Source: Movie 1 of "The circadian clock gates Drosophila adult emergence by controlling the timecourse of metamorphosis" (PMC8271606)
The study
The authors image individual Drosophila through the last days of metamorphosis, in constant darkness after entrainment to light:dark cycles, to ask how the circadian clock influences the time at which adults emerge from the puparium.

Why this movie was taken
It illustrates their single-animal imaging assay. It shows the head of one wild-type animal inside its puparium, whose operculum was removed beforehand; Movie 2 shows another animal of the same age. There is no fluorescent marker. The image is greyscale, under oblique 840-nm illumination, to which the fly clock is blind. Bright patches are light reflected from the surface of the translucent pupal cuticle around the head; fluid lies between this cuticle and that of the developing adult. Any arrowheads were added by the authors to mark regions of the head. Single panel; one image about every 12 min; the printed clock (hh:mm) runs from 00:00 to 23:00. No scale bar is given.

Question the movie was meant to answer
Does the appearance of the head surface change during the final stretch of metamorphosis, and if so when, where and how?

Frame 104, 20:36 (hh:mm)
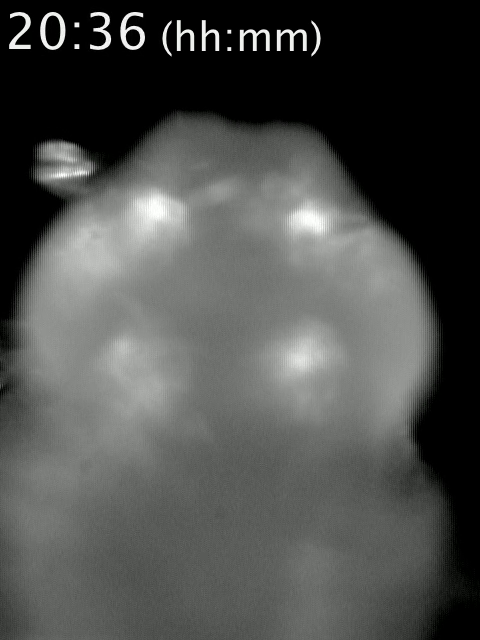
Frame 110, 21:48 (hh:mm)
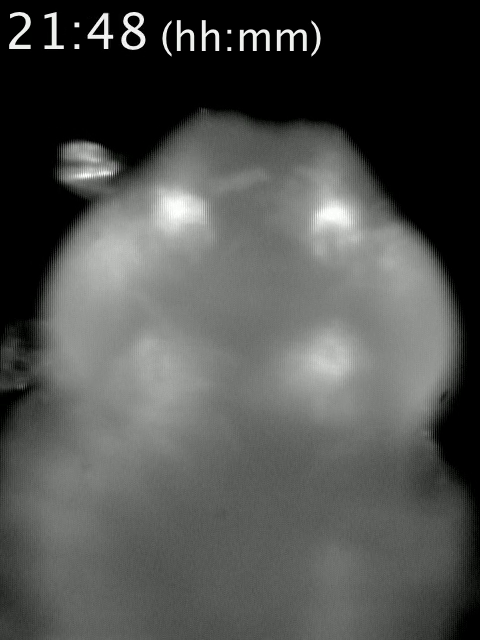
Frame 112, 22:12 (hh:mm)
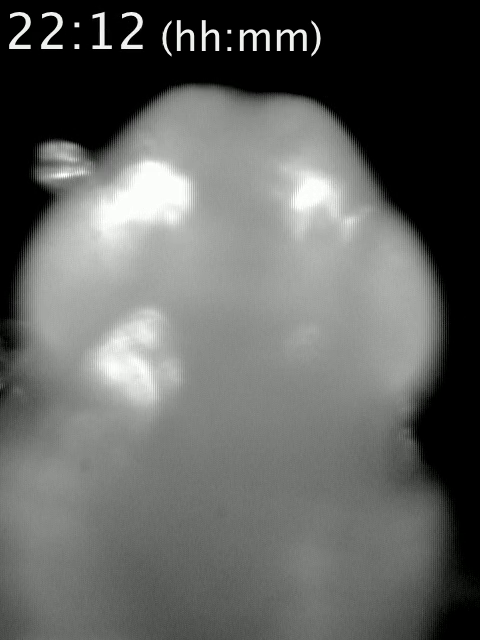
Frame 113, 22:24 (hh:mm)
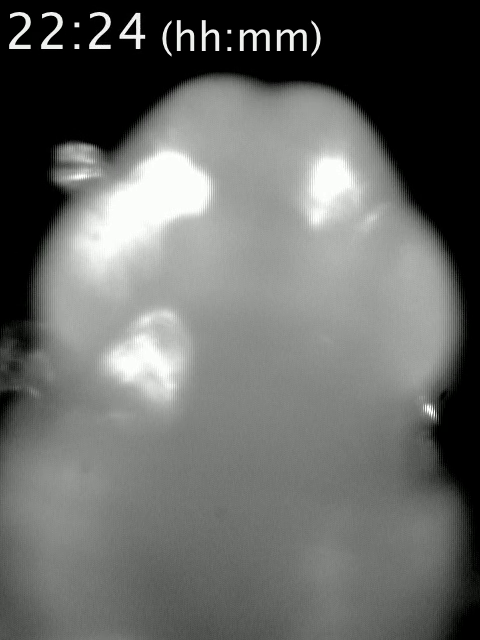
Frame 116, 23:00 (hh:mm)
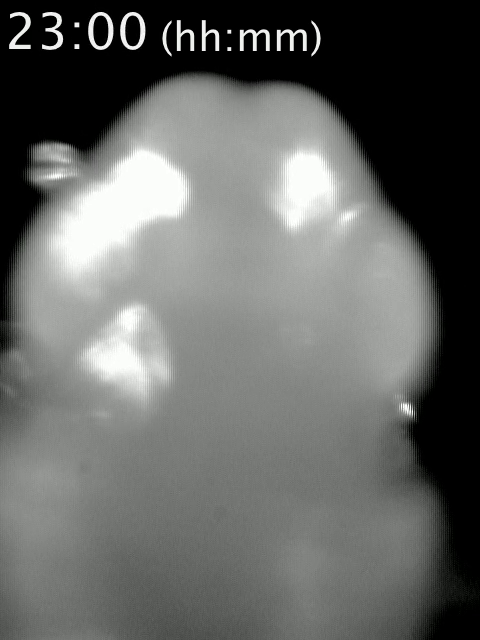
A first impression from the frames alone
The head front advances as a rapid step and then stays forward. Seen: the anterior swellings advance by about 6% and then 3% of head width within about 24 min, change from angular to domed, and hold to 23:00, while head width hardly changes. Established: ptilinum extension precedes eclosion in flies. Inference: haemolymph pressure extends the front and keeps it extended. A plateau rather than repeated retreat suggests sustained pressure or a mechanical latch, although 12-min sampling could hide pumping. As a sharp landmark near the authors' emergence time, it could separate the final trigger from earlier maturation.

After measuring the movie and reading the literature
Fly's forehead swells abruptly before it emerges
In both flies filmed, the forehead pushes forward in quick steps during roughly the last hour before the stated time of emergence while the animal turns brighter; this is most likely the known inflation of the forehead sac that flies use to push out of the puparium.

Late in this movie the front of the fly's head moves forward abruptly. After registration on fixed debris, both swellings and the notch between them advance 27-30 pixels between 22:00 and 22:12, about 7% of head width, and another 10-12 pixels, about 3%, by 22:24. They then vary by about a pixel until the last frame. Apart from a probable registration failure at frames 5-6, no other step in 23 hours exceeds 7 pixels. The outline changes from angular to domed. The neck and back of the eye hardly move, so the extension is mostly at the front. But width at fixed rows near the eyes rises by 11 pixels here and 24 in Movie 2, so some pitch of the head cannot be excluded.

The first reader missed two things. The step follows a slow retreat and then a slow advance of the front over many hours. And the animal brightens at the same time: frons 117 to 155, thorax 90 to 102, while the debris barely changes, so it is not mainly exposure.

The abrupt step occurs in 2 of 2 animals; staying at one position occurs in 1 of 2. In Movie 2 the main step is seen at 28:48, the front holds until 29:24, then advances again with doming at 29:36 and further at 30:00, the stated emergence time. There the brightening comes one frame before the main step, so brightness does not create the apparent motion.

The best explanation is extension of the ptilinum, the sac that flies inflate to open the puparium. The nearest paper I opened states that operculum opening requires this expansion, driven by thoracic muscles, and reports mutants repeatedly inflating the sac. Here the sac is inferred from position, shape and timing. Pressure was not measured, and a latch is untested; Movie 2's renewed advance speaks against a permanent one. With images 12 minutes apart, pumping cannot be tested.

As a landmark, two animals give roughly 50-60 and 70-85 minutes to the authors' approximate emergence times, too few to judge spread. In the passages and legends I read, the authors do not mention the step. Their individual traces show an abrupt rise 1-3 hours before emergence in many flies, but my own roughness measure did not jump at the step, so that link is open.

The event is real in both animals and is known biology. What remains is the order of brightening and extension, resolved in one animal only; filming from the side at a frame per second would test it.

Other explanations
(1) Whole head sliding or pitching forward, about 10%. Against: neck notch and posterior eye contour almost unchanged, displacement graded towards the front. For: upper eye contour and width at fixed rows do shift, and one top view cannot exclude pitch. It may also accompany ptilinum extension.
(2) Only the pupal cuticle lifts off the head (air or fluid between layers), about 3%. For: reflections become large and saturate. Against: the front continues forward in Movie 2.
(3) Brightness or threshold artefact, about 1%. Against: edge taken at half the local head brightness, 40 px displacement, changed outline; in Movie 2 brightness jumps at 28:36 with only 3-6 px of movement.
(4) Stage shift, zoom or splice, about 1%. Against: debris and neck stay fixed after registration; late frames are not duplicates.
Cause of the brightening: air filling of tracheae or air sacs, or air between cuticles, is possible but untested.

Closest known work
Nearest, opened: PMC7225733. It states that operculum opening requires ptilinum expansion by rhythmic contraction of thoracic muscles before eclosion (citing Miyan 1989); in its video, Eh-null mutants rescued in Inka cells repeatedly inflate their ptilina and often appear to start before molting-fluid resorption. Same: forehead expansion shortly before emergence. Different: repeated inflation in fast video, no latency or held position in the passages read. Left as new: only the 12-min description of two steps with a hold, and the brightness change, in two animals.
PMC4940448 (opened): near-infrared tsetse imaging; prominent ptilinum and air pockets around the head before emergence; no step measured.
PMC8271606: source, opened.
PMC9808536 (abstract only): 'G' stage, 3 h before eclosion.
PMC12393706, PMC2942807, PMC10671814, PMC6936260 (opened by keyword): nothing on ptilinum extension found.
Older papers on ptilinum extension and tracheal filling at adult ecdysis were not found in the searchable set; they are leads from memory only.

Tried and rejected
Raw top-edge positions were confounded by frame-to-frame image shifts, so I registered on fixed debris. Rejected: exposure change (debris nearly constant), duplicated late frames, threshold artefact, pure rigid translation of the head. Failed: a local-SD roughness measure showed no jump at the step (3.57 to 3.44 in the main movie; 3.28 to 3.92 and back to 3.5 in Movie 2), so the step could not be tied to the terminal rise in SI Fig. S3. Automatic edges for the last Movie 2 frames were spoilt by the printed clock. Ten searches found no paper measuring a held, stepped extension or its latency.

